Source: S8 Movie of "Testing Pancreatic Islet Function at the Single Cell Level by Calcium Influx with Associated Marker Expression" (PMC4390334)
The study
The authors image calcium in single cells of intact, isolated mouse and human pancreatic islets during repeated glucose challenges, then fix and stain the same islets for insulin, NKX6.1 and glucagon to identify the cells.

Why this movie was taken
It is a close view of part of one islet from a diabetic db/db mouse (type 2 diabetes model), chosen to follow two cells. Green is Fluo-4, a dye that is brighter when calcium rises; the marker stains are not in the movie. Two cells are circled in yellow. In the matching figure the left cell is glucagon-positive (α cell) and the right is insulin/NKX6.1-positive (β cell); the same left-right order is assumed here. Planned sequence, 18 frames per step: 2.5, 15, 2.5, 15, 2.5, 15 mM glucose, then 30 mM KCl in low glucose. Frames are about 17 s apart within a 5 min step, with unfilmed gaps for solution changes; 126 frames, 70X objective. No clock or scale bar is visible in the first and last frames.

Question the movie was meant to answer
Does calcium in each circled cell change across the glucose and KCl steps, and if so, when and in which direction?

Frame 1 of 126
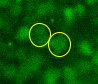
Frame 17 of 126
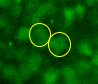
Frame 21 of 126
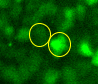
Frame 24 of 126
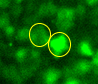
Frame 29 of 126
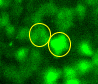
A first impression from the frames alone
An unidentified neighbour fires brief calcium flashes, more often in low glucose. Seen: repeated flashes confined to this cell occur in low glucose (such as frames 11, 15, 40, 43 and 83), and it is nearly silent late in the first high-glucose step. Earlier notes counted more flash frames in every low step than in the high steps. Inference: it behaves more like a classic α cell than the circled glucagon-positive cell, so two α-cell behaviours may sit side by side, or it may be a δ or other endocrine cell. At 17 s sampling the counts are only a lower limit.

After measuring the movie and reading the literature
Flickering neighbour is probably an ordinary glucagon cell
One small unmarked cell beside the circled α cell in one diabetic mouse islet flashes with calcium in all six glucose steps, with more bright frames in low glucose (27 of 54) than in high (12 of 54), and the paper's staining of this field suggests, without proving, that it is an ordinary glucagon cell.

What cannot be settled comes first. The flashing cell carries no published label of its own, somatostatin was not stained, and frames are 17 s apart. Its identity and the cause of its flashing are therefore inferred.

The flashing itself is real. In the opening low-glucose step this one cell's brightness jumps about 6.5 times more from frame to frame than the typical place in the field, from one compact spot, without following either circled cell. The movie is not spliced, apart from a near-duplicate pair, frames 3 and 4. KCl lifts the cell too.

The glucose bias is modest. Bright frames number 27 of 54 in low glucose and 12 of 54 in high, with low ahead in 3 of 3 pairs. Yet at the lowest threshold separate flashes number 8 in low and 11 in high, and one high step is more variable than two low steps. The cell quietens late in the first high step but fires in 3 of 3 high steps. 'More time bright in low glucose' is fair; 'shut off by high glucose' is not.

The paper stains this same field in S4B Fig. An elongated glucagon-positive cell touches the left circle near where the flashing cell should be, with an insulin-positive patch beside it. In 6 of 6 landmark fits the glucagon cell is the nearer match; in 2 of 2 circle-only alignments the insulin patch is. A separate, weak mask fit favours glucagon. I put a glucagon identity at about 60%.

The other movies help less than they seem to. The single stained wild-type α cell in S6 flashes too, but its steps 1 and 3 show the same images, leaving 2 independent low-glucose flashes against 2 in high. The single wild-type β cell in S7 is quiet in low glucose and active in high.

This is not unusual biology. The authors report both inverse and high-glucose responses among diabetic glucagon cells. Labelled α cells oscillate in low glucose, fall into low-glucose, high-glucose and always-active groups, and stay more active in higher glucose after a high-fat diet. What is left as new is one unlabelled example in a db/db islet.

The 'two α behaviours side by side' idea also needs a secure partner. The S3 plots look exchanged relative to the movie circles, and the left circle is only partly glucagon-positive. Full-resolution registered stains, adding somatostatin, and imaging at 1 Hz or faster would settle it.

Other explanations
1. Insulin-positive β cell: about 20%. For: an insulin patch lies beside the glucagon cell and is nearer in 2 of 2 circle-only alignments. Against: activity in 2.5 mM glucose before any stimulation, unlike the single S7 β cell; farther in 6 of 6 landmark fits.

2. δ or other endocrine cell: about 18%. For: somatostatin was not stained; δ-cell activity around low glucose and heterogeneous δ responses are reported. Against: a glucagon-positive candidate is already present at the site.

3. Noise, focus, splicing or bleed from the circled cells: about 2%. Against: step-1 change 6.5 times the field median, compact footprint, no correlation with the circled cells, no repeated blocks.

Separate question, the glucose bias alone: chance or order of steps about 25%. Low exceeds high in bright frames in 3 of 3 pairs, but the lowest-threshold onsets and the variability measure do not separate the conditions.

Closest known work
Nearest: PMC13655181 (opened): GCaMP α cells in mouse pancreatic slices sort into low-glucose-sensitive (about 53%), high-glucose-sensitive (about 15%), constantly active (about 10%) and inactive. Same: oscillation mostly in low glucose, different α behaviours in one preparation. Differs: labelled cells, fast imaging, no db/db comparison in the passages read.
PMC7322681 (opened): α-cell oscillations at 1 mM glucose are reduced at 6 mM, less so after high-fat diet; about 60% of control α cells stay active at 6 mM, more on the diet, with great variability. Differs: diet model, 6 mM.
PMC3471958 (opened): Fluo-4 in labelled mouse α cells in intact islets, about 1.2 oscillations per minute in low glucose. Differs: healthy islets.
PMC4390334 (source, opened): the WT α cell of S6/S2A and the statement of both behaviours in diabetic islets.
PMC9240067 (abstract only): heterogeneous α and β oscillation patterns.
Left as new: at most one unlabelled example in one db/db islet.

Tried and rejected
Noise, drift, focus and bleed from the circled cells: rejected by the field-wide noise map, footprint and correlations. Repeated or spliced frames in the main movie: only frames 3 and 4 match, while the same test finds repeats in S6, S7 and S9. 'Silent in high glucose': rejected, it flashes in 3 of 3 high steps. A firm rise in event rate in low glucose: not robust to threshold, and variability does not separate the steps. S6 as proof of low-glucose bias: rejected, 2 independent low flashes v 2 high. A second flickering cell at (14,75) is silent in step 1 and starts in high glucose, so flicker alone is not a low-glucose signature. Identity by circle position alone: points to the insulin patch, against the landmark fits.

